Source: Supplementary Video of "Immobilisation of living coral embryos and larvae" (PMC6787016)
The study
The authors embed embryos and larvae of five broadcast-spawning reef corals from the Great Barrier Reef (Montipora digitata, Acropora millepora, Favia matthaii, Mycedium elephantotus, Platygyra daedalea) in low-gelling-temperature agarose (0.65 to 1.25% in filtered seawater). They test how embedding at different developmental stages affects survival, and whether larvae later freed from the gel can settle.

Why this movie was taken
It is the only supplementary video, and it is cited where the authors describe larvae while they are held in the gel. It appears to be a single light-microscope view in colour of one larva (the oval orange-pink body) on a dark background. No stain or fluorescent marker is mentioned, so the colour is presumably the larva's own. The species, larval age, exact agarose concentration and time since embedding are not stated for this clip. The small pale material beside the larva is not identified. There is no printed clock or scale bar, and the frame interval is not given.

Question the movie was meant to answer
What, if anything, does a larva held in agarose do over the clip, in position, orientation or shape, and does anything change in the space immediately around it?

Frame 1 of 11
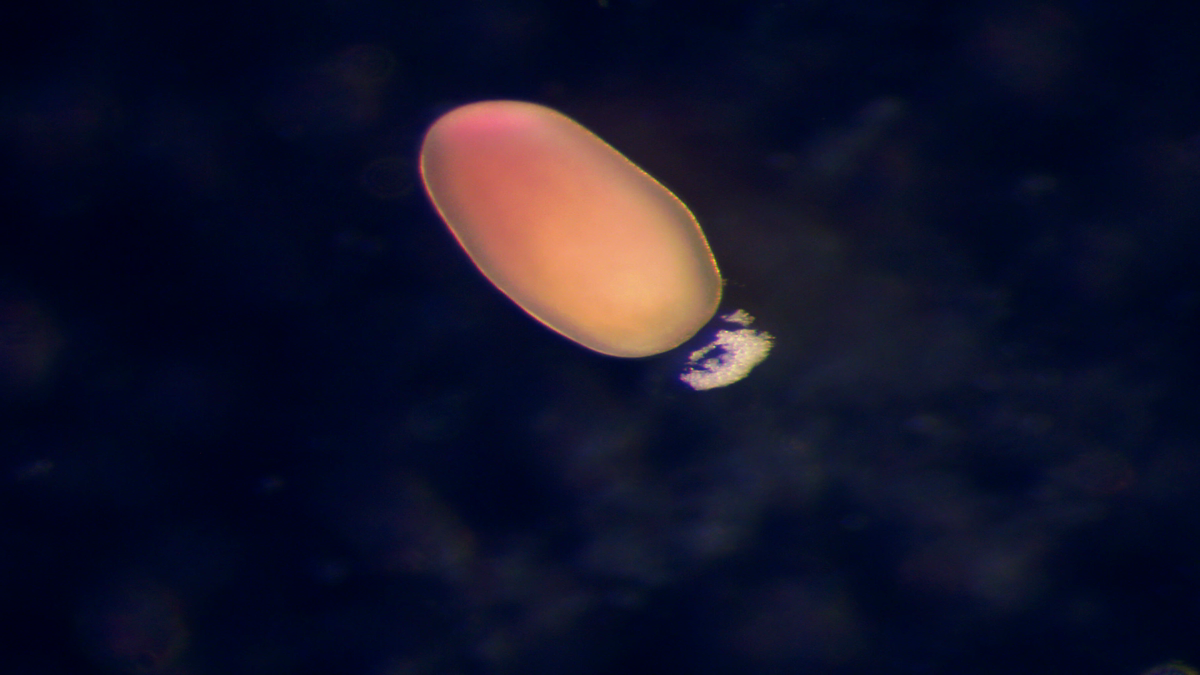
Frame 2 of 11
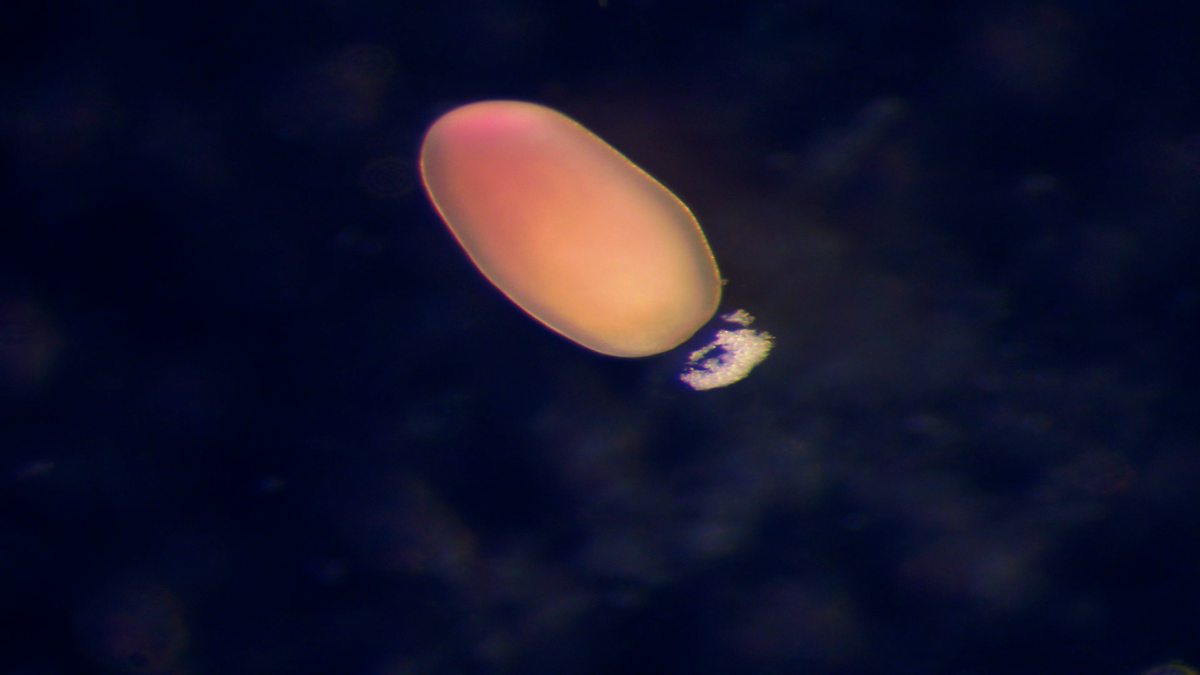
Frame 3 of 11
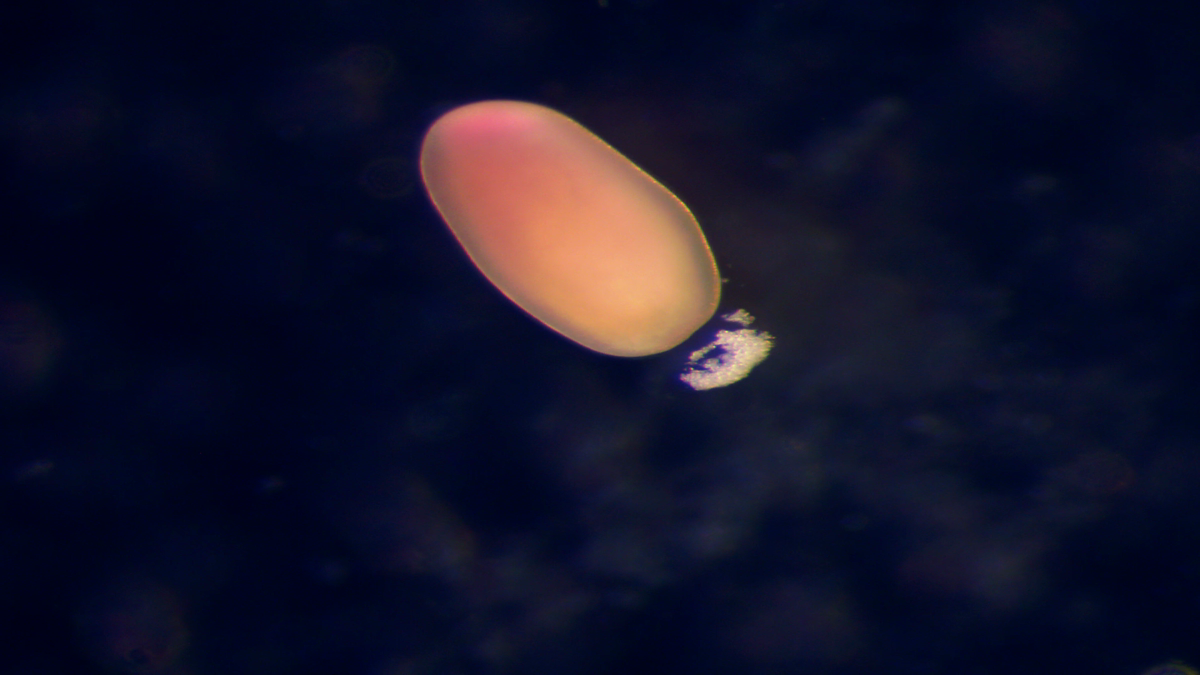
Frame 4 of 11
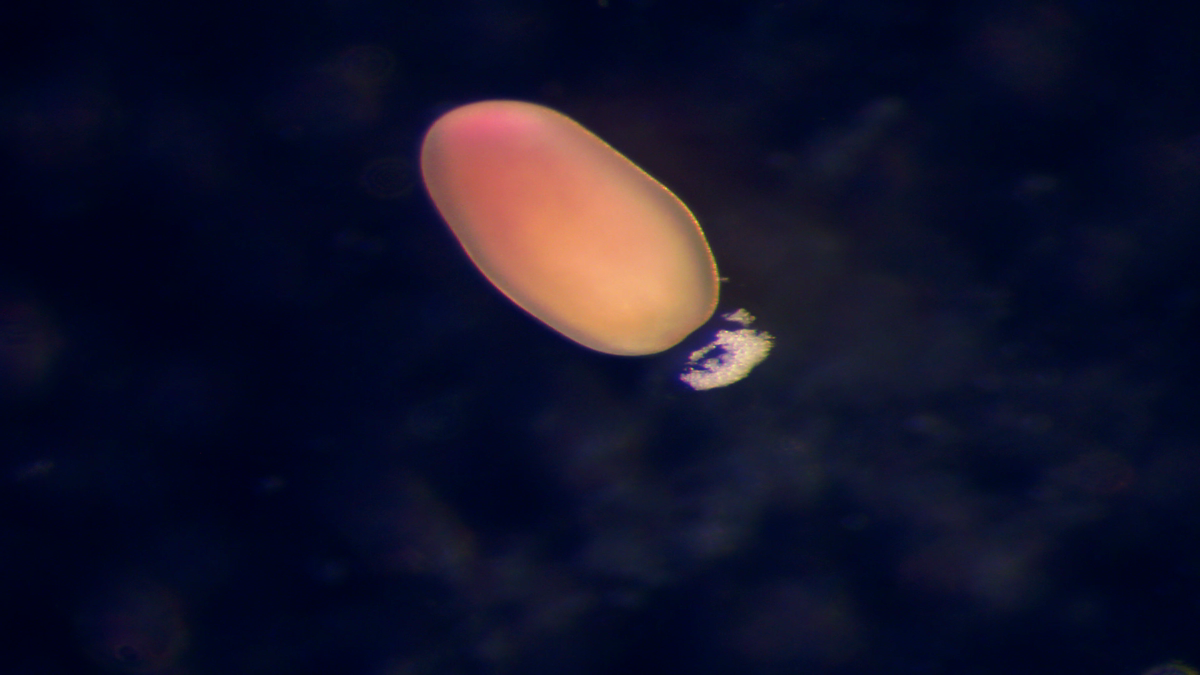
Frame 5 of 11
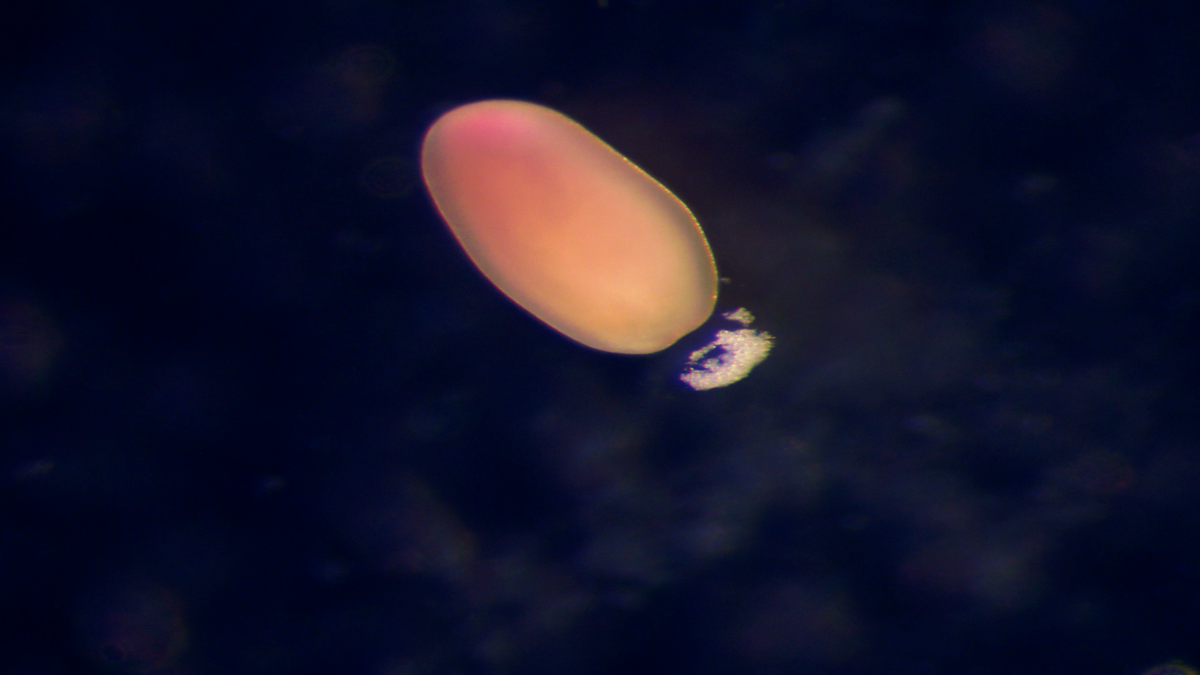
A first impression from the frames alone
The larva's pigment turns under a nearly fixed silhouette. Frames show the pigment patch moving from the tag-side edge well onto the near face, by eye about a fifth of the body width, with the core mottling sliding the same way. The flanks and pigmented end keep almost the same contour. A rigid larva with its own hollows should carry them round as it rolls. Either these regions are round in section, or a soft body is turning inside a gel pocket that sets its shape, like a tank tread. Stirring of the interior under a still wall is a third option. If the pocket moulds the body, the shape of an embedded larva would partly record the gel rather than its own anatomy, which matters for any use of agarose-held larvae in imaging.

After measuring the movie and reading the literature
Gel-held coral larva rolls; outline ordinary
In the one clip available, a coral larva held in gel turns about its long axis while most of its outline stays still, which is what a body that is round in cross-section would do, so the clip gives no sign that the gel is shaping it.

What the clip cannot test comes first. There is one larva, one movie and one view, with no freed larva, surface beads or labelled gel. A round body and a soft body in an equally round pocket would look alike.

The motion is real. Background and main debris are still. The pigment centroid crosses about 22% of the local width, mostly after frame 5. Core texture turns the same way in 10 of 10 frame pairs, with no axial slip in 9 of 10, and the method recovers imposed rolls to within a degree. The angle is less secure: about 83-85 degrees with the chosen shading correction, 95-99 with stronger correction, 30 or less with weaker, about 60 with another geometry, and two-frame matches agree in only 2 of 9 cases. I claim direction, not a precise angle.

The outline of the pigmented half and mid-body holds to about half a pixel. Much of the puzzle disappears once the proportions are corrected. Fig. 1f appears to show the same larva and debris, but the movie is about 1.4-1.5 times wider for its height (figure read by eye). In the raw movie texture crosses the body axis obliquely in 8 of 10 pairs; at a stretch of 1.46 those 8 cross at 75-89 degrees, while two poorly matched pairs disagree. With the stretch removed, the pigmented half is mirror-symmetric about the axis to 0.3-0.4 px, against 1.1-2.0 px raw. A body round in section can roll behind such an outline without any mould.

The debris end is the contrast. It is not round and its outline is not fixed: the midline swings 8-12 px while the debris mass stays put. Its width also dips by up to 9%, so slight softness remains possible.

I conclude that rolling of a nearly round larva is most likely (75%). Roundness in depth, rigidity and ciliary drive are inferred. Moulding (12%) is not supported but not excluded. Interior stirring (8%) is unlikely; rim specks do not persist between frames, though ciliary flicker could do that too.

The source paper already states that larvae rotate in place and cites this video. All three figures were opened; only Fig. 1 bears on it. Aiptasia larvae in agarose also keep rotating, trapped ones revolve lengthwise, and Acropora spin inside cocoons. What remains is a steady contour in one larva, explained by roundness, and a caution against measuring shape from this movie's proportions.

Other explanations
1. Soft body treading inside a pocket that sets its shape: about 12%. For: steady outline; a round mould would look the same. Against: no mould is needed for a round part, and the non-round end sweeps several px beside debris that does not move. Untested directly.
2. Interior stirring under a still wall: about 8%. For: the pigment displacement is small for the estimated roll, so pigment may lie near the axis. Against: bright specks on the rim do not persist (upper-rim pattern correlation -0.12 to 0.20 between successive frames), so there is no still speckled wall; but ciliary glints or flicker would look the same, so this is weak. The debris-end outline changes with the turning, and the paper reports whole-larva rotation.
3. Active contraction or bending without rolling: about 3%. A. millepora can contract, but the front outline is steady.
4. Drift, lighting or splicing: about 2%. Background is fixed.

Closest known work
Nearest: PMC6787016 (opened), the source: same movie, rotation in place stated, contour not measured.
PMC6219564 (opened, passages): Aiptasia larvae in agarose stop swimming but keep rotating by ciliary beating (Movie S1). Same phenomenon, other cnidarian, no contour analysis in the passages read.
PMC6592900 (opened, passages): trapped Aiptasia larvae revolve about their length, are deformable and look slightly compressed; microfluidic traps, not gel.
PMC5040398 (opened, passages): Acropora embryos become ciliated and spin inside mucous cocoons; sediment, not gel.
PMC13245902 (opened, passages): A. millepora larvae contract in darkness; not gel.
PMC13111671: search result only, not opened.
What is left as new: only the measurement that one larva's front outline is steady and symmetric while it turns, which roundness explains.

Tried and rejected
Raw-axis block matching gave a diagonal texture drift; it fell to near zero axial slip after aspect correction.
Flow direction against the axis: 8 of 10 pairs give 54-74 degrees raw and 75-89 at stretch 1.46; the two poor pairs disagree (8-9: 89 raw, 61 at 1.46; 10-11: 5 raw, 14 at 1.46). Correlation strength does not select a stretch. Front symmetry is best near 1.35-1.4, but choosing stretch by symmetry would be circular as proof of symmetry, so stretch rests on Fig. 1f and flow direction.
First-harmonic fit of debris-end midline, R2 0.91-0.98: three parameters on a smooth 11-point curve, not proof of rigidity.
Rim specks: not persistent, ambiguous.
Two-frame closure: failed after frame 2.
The first version of this report gave 85% for rolling of a round body; lowered to 75%.

